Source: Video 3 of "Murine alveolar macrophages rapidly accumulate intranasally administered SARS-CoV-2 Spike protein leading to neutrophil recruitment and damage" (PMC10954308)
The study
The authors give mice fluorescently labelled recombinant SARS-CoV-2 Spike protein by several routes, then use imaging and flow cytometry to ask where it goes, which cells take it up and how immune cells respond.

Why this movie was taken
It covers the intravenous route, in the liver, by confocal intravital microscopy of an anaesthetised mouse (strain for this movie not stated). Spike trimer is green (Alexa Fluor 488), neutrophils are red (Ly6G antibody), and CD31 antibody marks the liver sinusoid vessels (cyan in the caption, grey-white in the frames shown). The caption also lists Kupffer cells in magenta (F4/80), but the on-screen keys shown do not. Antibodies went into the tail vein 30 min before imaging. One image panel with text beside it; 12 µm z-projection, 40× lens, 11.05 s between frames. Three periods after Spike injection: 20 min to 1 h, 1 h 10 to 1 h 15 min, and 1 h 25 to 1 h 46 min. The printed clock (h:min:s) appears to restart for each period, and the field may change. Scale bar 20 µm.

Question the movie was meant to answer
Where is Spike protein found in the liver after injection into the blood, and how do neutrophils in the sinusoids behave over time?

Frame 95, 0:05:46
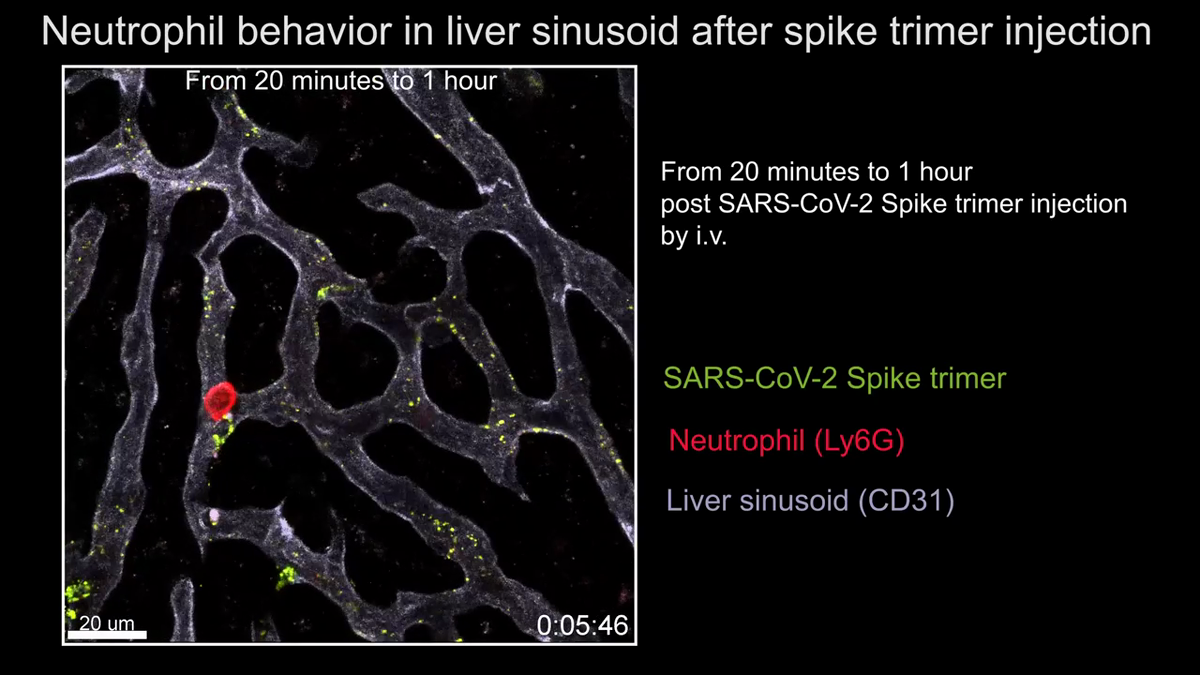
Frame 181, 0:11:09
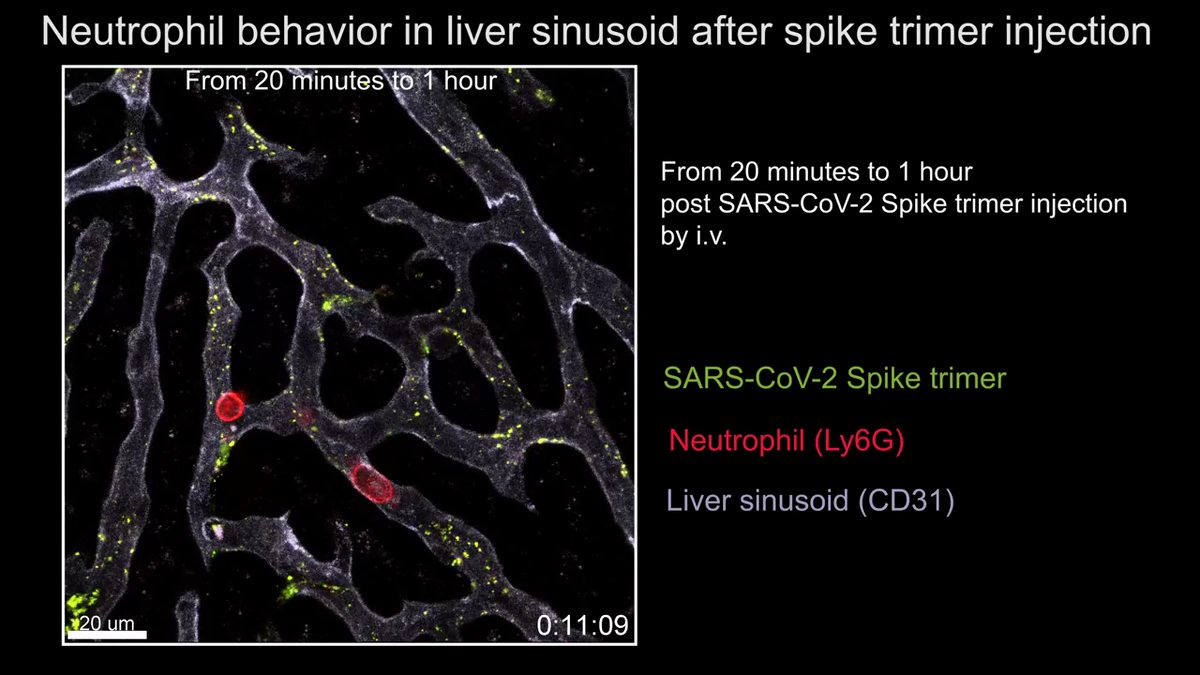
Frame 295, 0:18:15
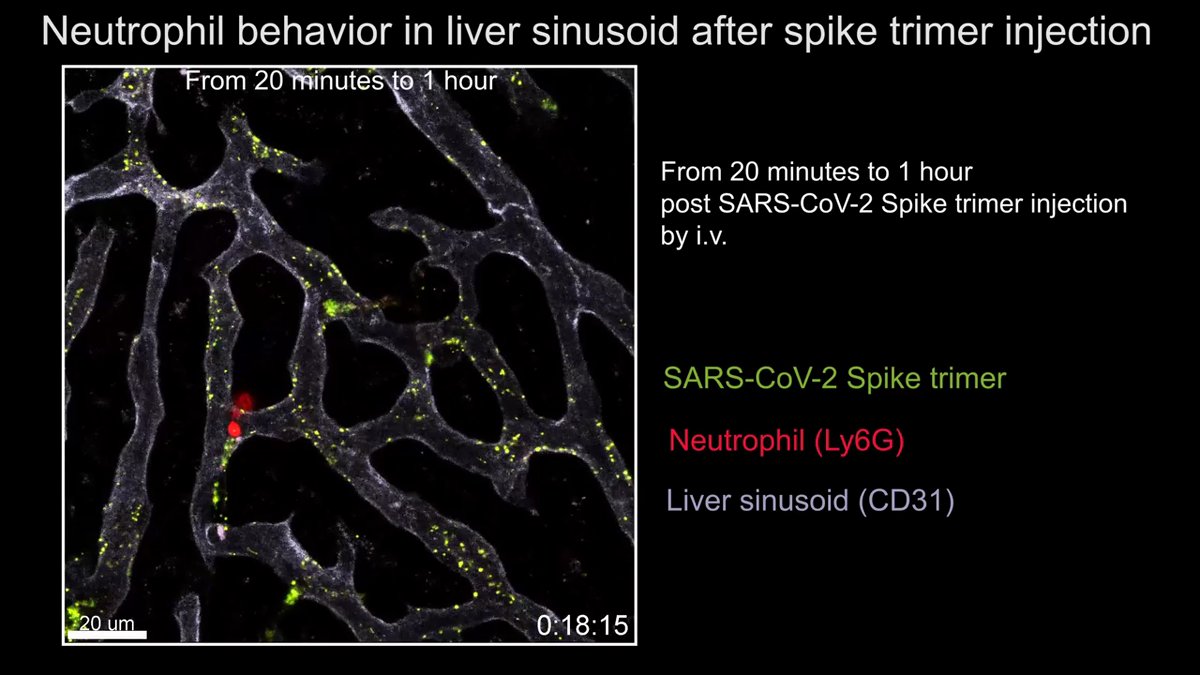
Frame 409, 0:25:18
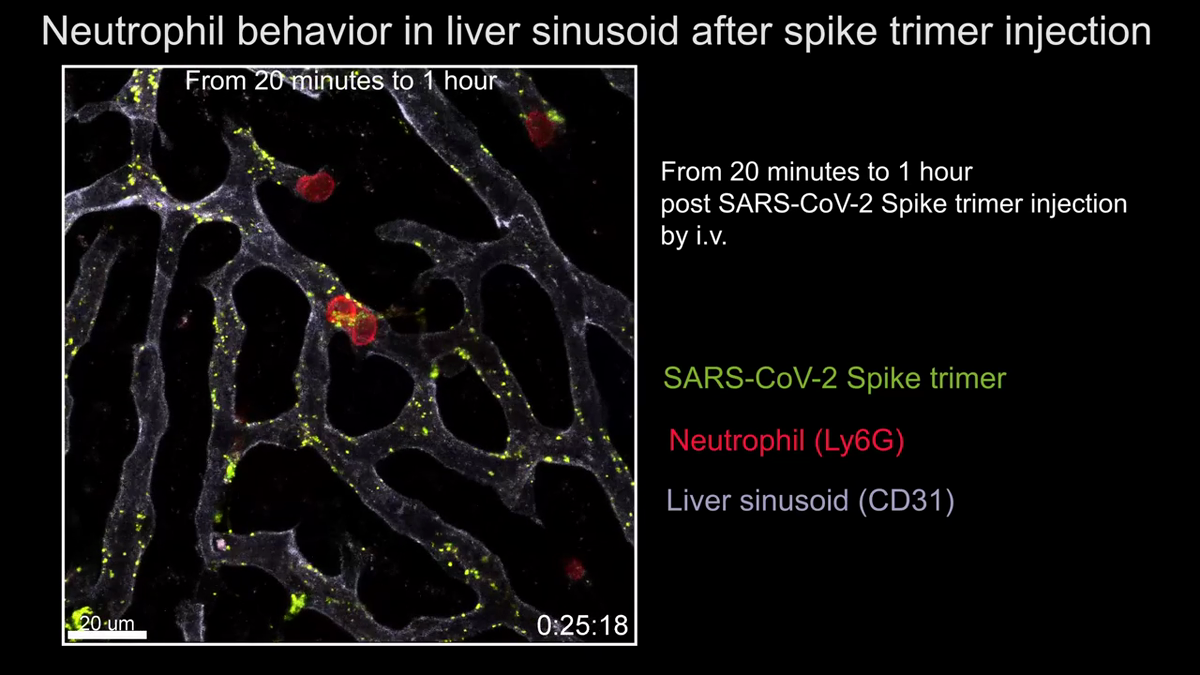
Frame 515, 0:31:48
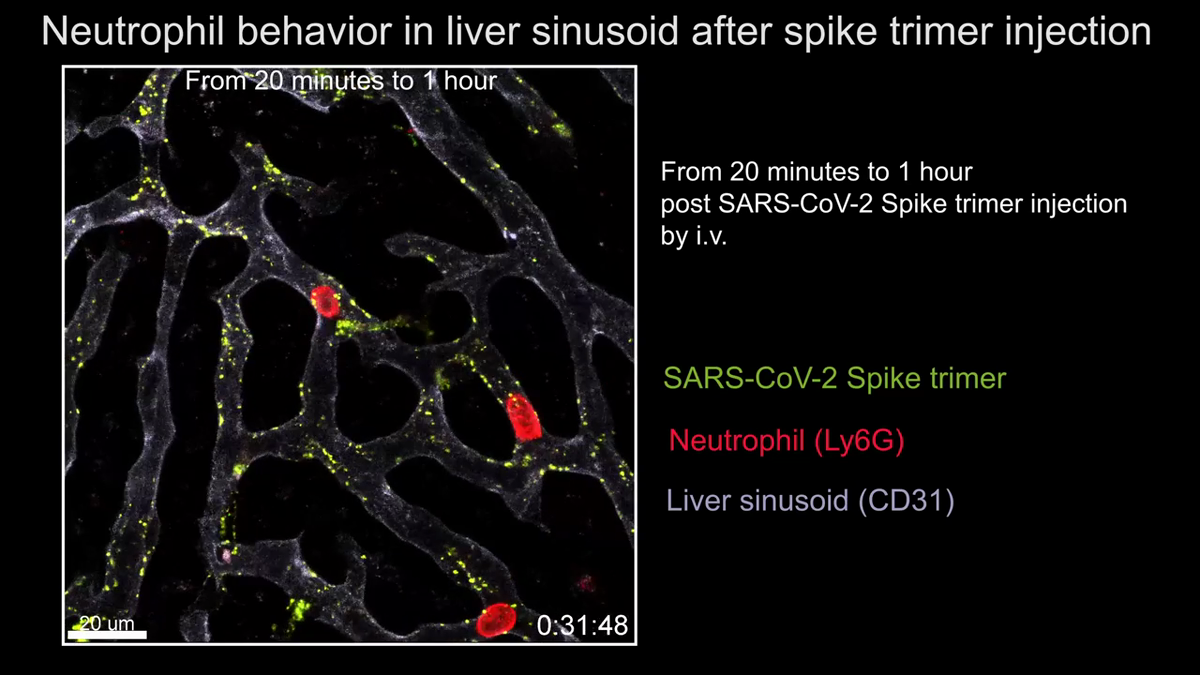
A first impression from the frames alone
An arrested neutrophil splits into a thin-walled Ly6G ring outside the CD31 outline and a shrinking Ly6G-bright core. Seen: a rounded neutrophil held at the branch point for minutes grows a bud. By 0:14:30 the bud is a hollow Ly6G-lined ring beyond the vessel outline. The original body loses its ring-like look, becomes solid and bright, shrinks from about 8 to 4 µm and separates from the lobe. Other neutrophils pass intact in the same field. Inference: this could be one-sided ballooning during lytic or apoptotic death, or a failed or partial exit in which the front passes the wall and the rear stays behind and condenses. The unequal outcome, one hollow and one condensed part, is not what simple loss of focus predicts. A role for Spike or for the anti-Ly6G antibody is unproven.

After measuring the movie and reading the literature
Neutrophil splits at a liver vessel wall
One neutrophil held in a liver capillary pushes a round lobe past the vessel outline while the part inside shrinks to a small bright ball that breaks away and comes to rest against a Spike-laden deposit.

The depth position, a DNA or death dye, a separable F4/80 signal and a control liver are all missing, so this report can establish a shape change in one cell but not its cause.

One neutrophil crawls along a liver sinusoid, touches a Spike-rich deposit at a branch point and rounds up. A bud then grows beyond the CD31 outline to a lobe about 6.4 µm across, while the part in the vessel shrinks from about 8 to 3.7 µm and becomes more uniformly bright. A Spike-dotted wall line stays between them. The neck thins at frames 263-269 and the small body moves about 4 µm away. The reader's observation is real.

The hollow look is partly optical: ring and disc alternate between acquisitions (interior/rim 0.44 at 269, 1.57 at 273), and the fading lobe flashes back at 377, 395 and 401. There is no net swelling: lobe plus body cover 56 µm2 at frame 115 and 45 at 259. Ly6G falls by about half, and bleaching could give about a third. These points weaken lytic ballooning without excluding it. The falling area also means simple transfer from body to lobe does not balance.

A failed, partial or completed exit that leaves the rear behind fits best. I had also favoured pulling by the Spike-rich cell, because its tip closes on the rear before separation and both then retreat together. A further test went against that. The body moves first, 1.75 µm against 0.57 µm between frames 265 and 275, and the best velocity match has the deposit about 44 s behind. The deposit also shifts several micrometres at other times. Of three neutrophils followed while touching Spike-rich deposits in this period, one split and two stayed whole, one of them at this same deposit. Contact is seen; pulling, uptake and any role of Spike are not shown, and the cell is Kupffer-like by appearance only.

The paper uses this movie for Spike location and neutrophil presence. Its liver figure shows no split; fragments are counted in cremaster, and damaged neutrophils are shown beside a lung macrophage. Videos 1 and 2 were too coarse to test repetition, and the period-3 cluster cannot be resolved. The nearest known result is left-behind neutrophil fragments in inflamed venules. What remains new is a single filmed liver example.

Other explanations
1. One-sided blebbing or ballooning in lytic or apoptotic death, about 25%. For: smooth round lobe, condensed rear, body shrinkage, paper reports neutrophil damage elsewhere. Against: no net swelling, lobe flashes back late rather than bursting, Ly6G loss mostly matched by bleaching. No death marker, so not excluded.
2. Lobe entering an out-of-plane sinusoid, about 15%. For: other neutrophils appear at ends of truncated branches. Against: no CD31 branch at this corner, and a wall line between the parts.
3. Two separate cells or a pure focus artefact, about 5%. Against: continuous growth from one cell through a neck. Focus does explain the changing hollowness and may explain the final fading.
4. Within reading 1 or the exit reading, a macrophage pulling the rear off: about 10%. The a check timing runs against it; elastic recoil of the neck, with the deposit cell displaced or following, fits at least as well.
5. Anti-Ly6G or anti-CD31 antibody effects: untested.

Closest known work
Nearest: PMC13694715 (opened). Neutrophils leave spherical fragments of about 2 µm radius and elongated tails in inflamed venules, more so without GPR84. Same: rear detachment and fragment size. Differs: venules; here one liver sinusoid event with a rounded rear and a large round lobe.
PMC10431918 (opened): CD31 signalling frees trapped rears of extravasating neutrophils; no liver event.
PMC10897202 (opened): neutrophil vesicles, mostly up to 3 µm, in liver sinusoids; luminal release, not a split at the wall.
PMC10511239 (opened): neutrophils burrow whole into apoptotic hepatocytes; no such marker here.
PMC10954308 (source, opened): fragments counted in cremaster only.
Left as new: one filmed example of a neutrophil dividing at a liver sinusoid wall, with its rear resting on a Spike-rich deposit.

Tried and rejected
- Macrophage pulling, favoured in my first draft: the timing test put body motion ahead of the deposit, and the deposit is mobile anyway. Downgraded.
- Volume conservation: sphere estimates do not balance firmly; area falls from 56 to 45 µm2.
- Opposite z-ends: detrended lobe-body r = -0.40 (61-200), -0.12, +0.44, +0.28; no consistent sign.
- Bright-spot tracking jumps in some frames before 257 (outliers interpolated) and fails after about 395. Deposit-range segmentation is rough and may include segmentation jumps.
- Faint lobe rim in the blue channel: possible compression or bleed-through, not used.

